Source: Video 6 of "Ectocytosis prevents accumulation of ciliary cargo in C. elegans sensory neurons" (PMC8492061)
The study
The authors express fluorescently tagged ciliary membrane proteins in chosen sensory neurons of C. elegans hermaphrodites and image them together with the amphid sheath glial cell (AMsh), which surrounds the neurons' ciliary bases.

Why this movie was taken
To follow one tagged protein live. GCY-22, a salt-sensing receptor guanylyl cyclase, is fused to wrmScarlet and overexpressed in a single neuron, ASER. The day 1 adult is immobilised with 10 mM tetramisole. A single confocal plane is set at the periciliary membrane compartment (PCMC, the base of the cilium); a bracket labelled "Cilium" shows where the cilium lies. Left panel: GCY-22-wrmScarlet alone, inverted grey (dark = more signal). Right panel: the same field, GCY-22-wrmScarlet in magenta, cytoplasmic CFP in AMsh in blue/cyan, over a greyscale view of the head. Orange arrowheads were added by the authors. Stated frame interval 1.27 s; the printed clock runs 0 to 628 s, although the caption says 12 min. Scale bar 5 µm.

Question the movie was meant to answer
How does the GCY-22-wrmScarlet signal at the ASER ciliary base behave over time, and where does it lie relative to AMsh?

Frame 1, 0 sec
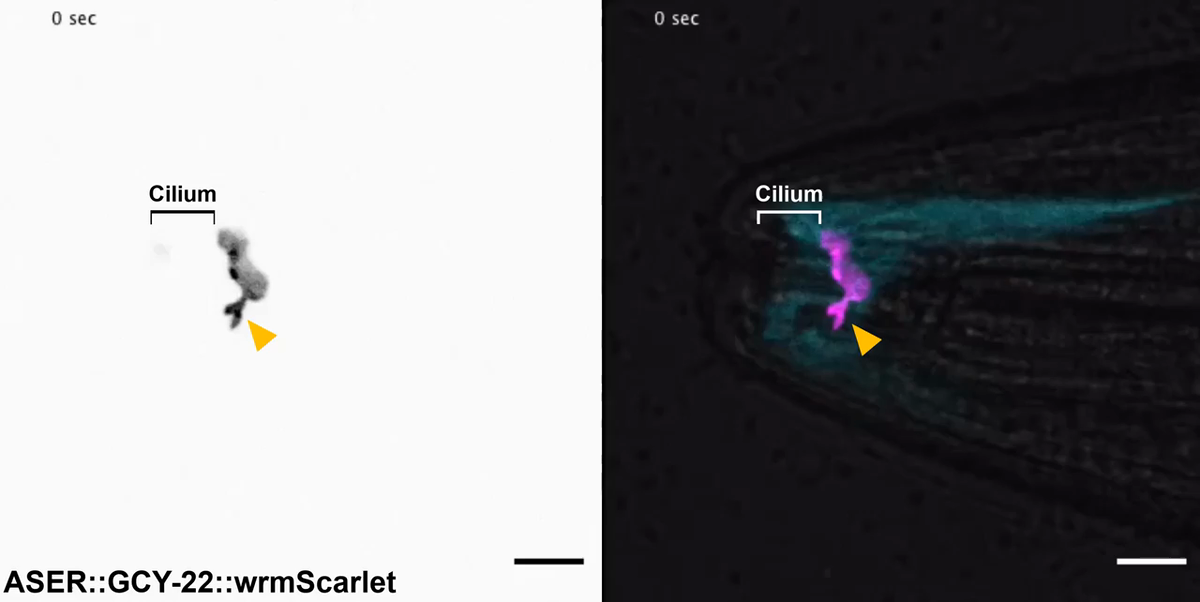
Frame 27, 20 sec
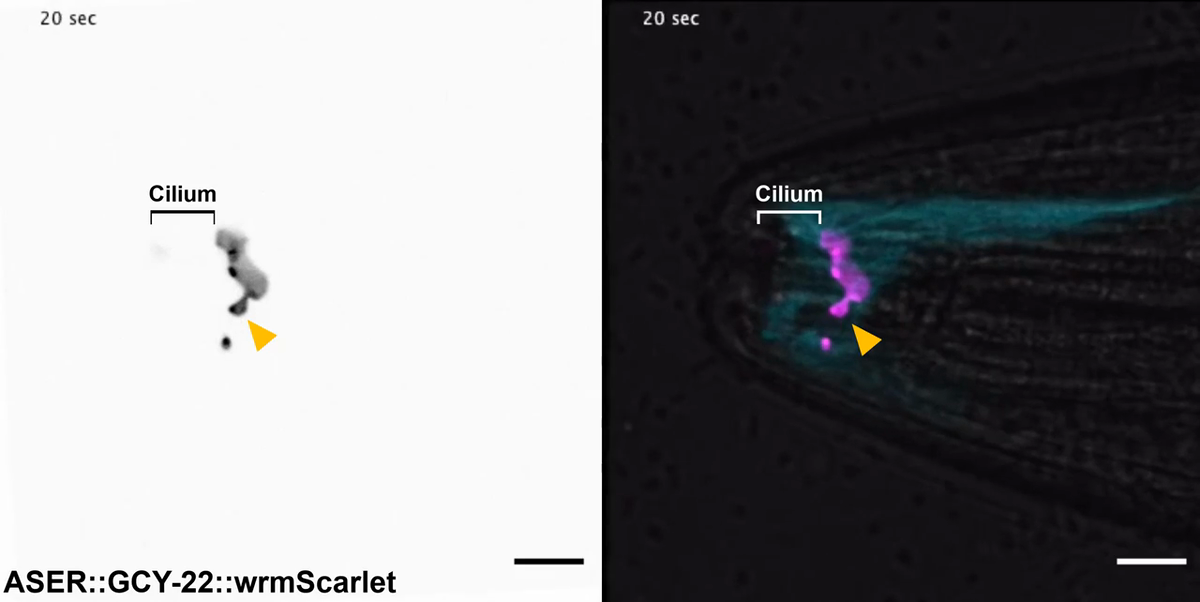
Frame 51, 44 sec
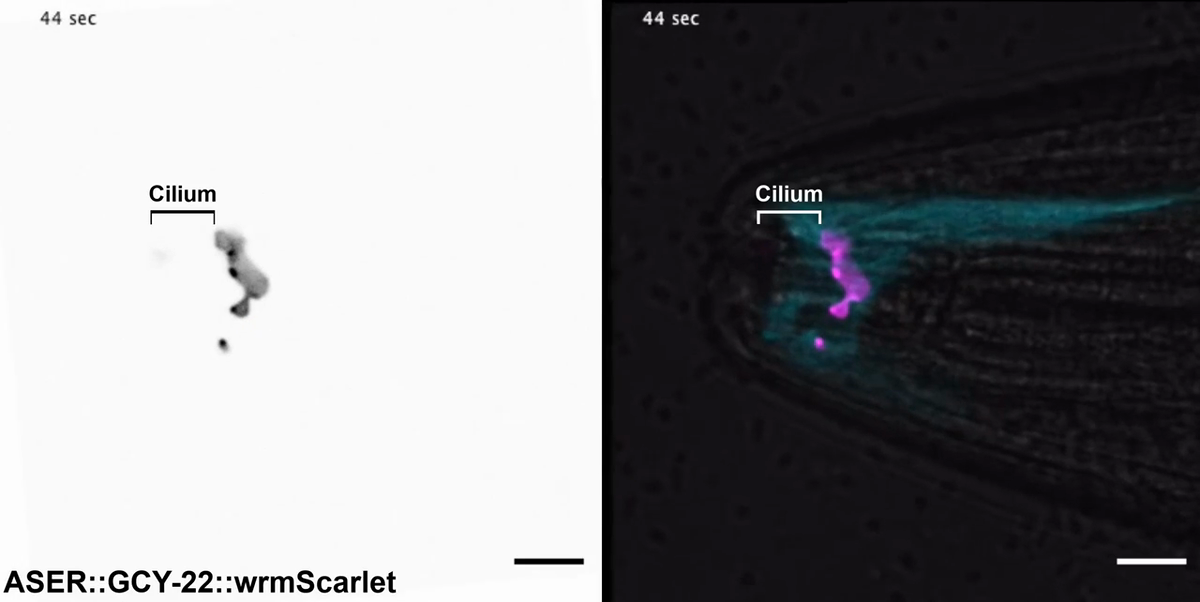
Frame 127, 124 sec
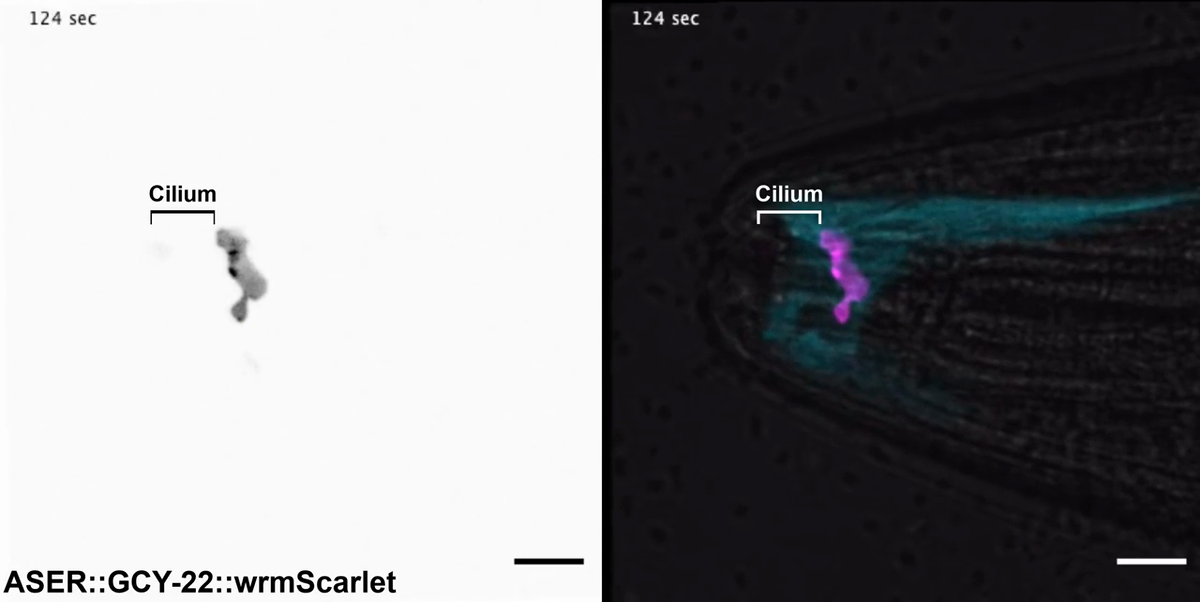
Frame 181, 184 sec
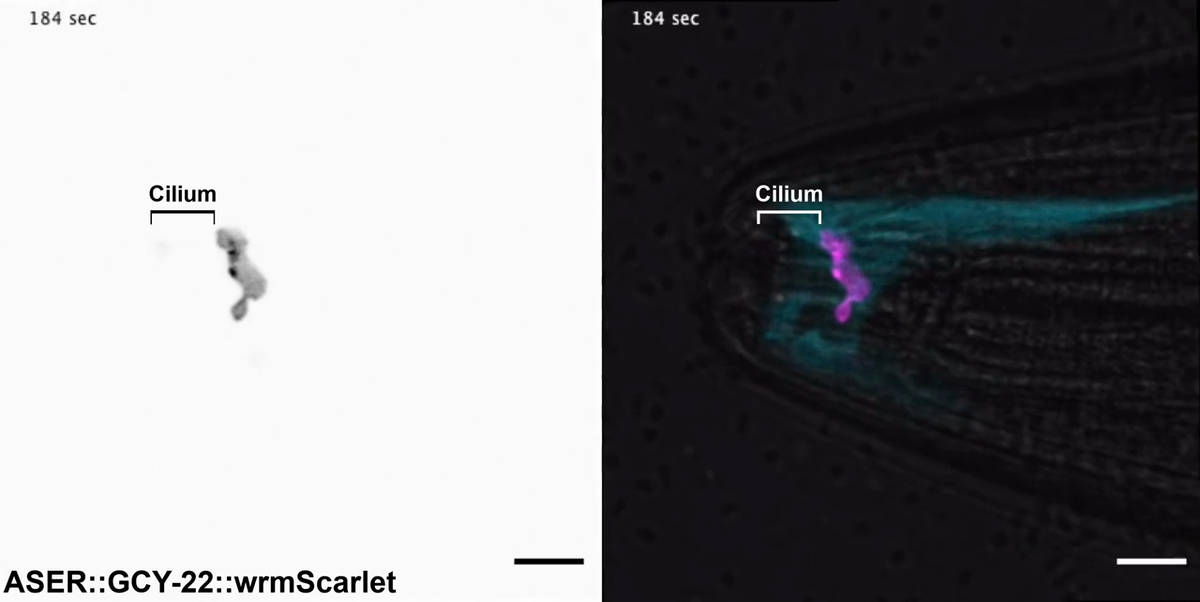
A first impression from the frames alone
Rapid pinching-off of a receptor-rich tip from the ciliary base into AMsh territory. Frames: the forked GCY-22-loaded protrusion becomes one finger, constricts, and by 20 s a compact body lies about 2.5 µm from a rounded stump while the rest of the PCMC hardly changes. Knowledge: cilia and their bases can shed ectosomes. Inference: the sudden jump after necking suggests scission under tension, by neuronal budding or glial traction. Direct capture of release within seconds, toward the glia, is the central event of the movie. One plane cannot exclude an unresolved tether or show enclosure.

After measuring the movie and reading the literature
Receptor-loaded tip snaps off the ciliary base
In one live worm, a finger on a nerve cell's ciliary base, loaded with a salt receptor, narrows and breaks off within seconds and its fragment lands beside the neighbouring glial cell; the authors report this release themselves.

This is one event in one animal, and the authors already report it. Whether the fragment was fully severed, enclosed or pulled by glia could not be tested in a single plane.

What is seen is clear. The base of the ASER cilium carries a two-pronged protrusion full of GCY-22. One prong stays; the other lengthens, hangs by a thin neck and is lost between clock 8 s and 12 s. The reader's 20 s is when the fragment comes into focus. The neck signal wavered, 171, 112, 163, then 120 of 250, before the break.

The main alternative is that the finger retracted while another body drifted into focus. Fluorescence accounting tests this. Among 162 image-to-image transitions, only this one shows a large source loss, 265 pixels against 73 for the next. The loss, 29,376 units, is near the tip's earlier 24,450. A body appears in the same step and reaches about 22,500. The landing site was empty in 5 of 5 earlier images. At frame 388 a bright body pops into view with no source loss, preceded by a faint blur, so the method recognises a focus event. Against a perfect account, only 30% of the loss is recovered at first and at most 77%; and a defocused body is nearly invisible in 10 of 87 later images.

The tip moved 1.7 µm in one step, which suits tension but does not measure force. It crosses a CFP-poor gap to the edge of an AMsh lobe that was already there. AMsh did not visibly move. Published tests are mixed: dominant-negative dynamin in AMsh leaves filopodia on the PCMC yet raises GCY-22 vesicle number in AMsh, and ced-10 loss changes nothing.

The second separation does not repeat the snap. Its pieces part slowly, without a jump, and the main piece touches the PCMC again near frame 527. Other movies opened (4, 5, 9) carry other cargo or cells: 0 of 3 show this event, and none could test it strictly.

The paper states elongation, neck narrowing and scission and cites this movie; Figures 3D, 4, 5-supplement 2 and 9 fit it. Raiders et al. filmed AFD fragments leaving for the same glia. What remains is small: the text says vesicles move retrogradely as soon as they are cut, whereas here a body, possibly not the same one throughout, stays near the base, as does the second piece. A fast z-stack with membrane markers for both cells would settle tether, enclosure and pull.

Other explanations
The first three, with best_explanation, sum to 100%.
1. Bud stretched but still tethered, about 8%. For: single plane; neck refilled once; the second piece regained contact. Against: gap near background, stump rounds up.
2. A pre-existing body entered focus while the finger retracted, about 3%. For: a body does pop up at the same place at frame 388, and defocused bodies can be very dim. Against: at frame 388 the source loses nothing (57,457 to 58,489) and a faint blur (25) precedes it; at frame 20 the source loses the whole tip and 5 of 5 earlier images are empty.
3. Drift, splice or display artefact, about 1%: surroundings static.
Cause of scission (separate question, untested). Glial pull as contributor, about 30%. For: fragment crosses to the AMsh lobe; AMsh DYN-1(K46A) leaves filopodia on the PCMC. Against: no visible AMsh movement; ced-10 does not change GCY-22 vesicle number in AMsh, DYN-1(K46A) raises it; AFD vesicles form without glia. Neuronal budding with later capture, about 50%; undecided about 20%.

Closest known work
PMC8492061 (source, opened): same event, same movie, same reading. Left over: the mass balance, the neck trace, the 1.7 µm jump and the failure to leave promptly; measurements on a reported event, not a new finding.
PMC8079151 (Raiders 2021, passages read): AFD fragments separate at 0.8 events/min and travel 1.05 µm/s along AMsh; same glia, different neuron, compartment and rate, CED-10-dependent.
PMC12675366 (2025 review, passages read): summarises AMsh uptake of ciliary EVs, citing the source.
PMC10023159 and PMC7043889: search abstracts only; exophers engulfed by hypodermis, and Rab28/BBSome limits on EV shedding.

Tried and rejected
Focus entry: rejected by mass balance, with frame 388 as a positive case. Drift: rejected. Repeated frames: real, limit timing, do not create the event. CFP exclusion at the body as proof of enclosure: abandoned, because the magenta display bleeds into green. Identity of the frame-388 body with the first: inconclusive, 14,640 units against 17,034 at frame 62 although the source had roughly halved, so it may be another vesicle. Second event as a replicate: not accepted; separated pieces seen by frame 334-351 (partly masked by the arrowhead), no jump, contact again at about frame 527.

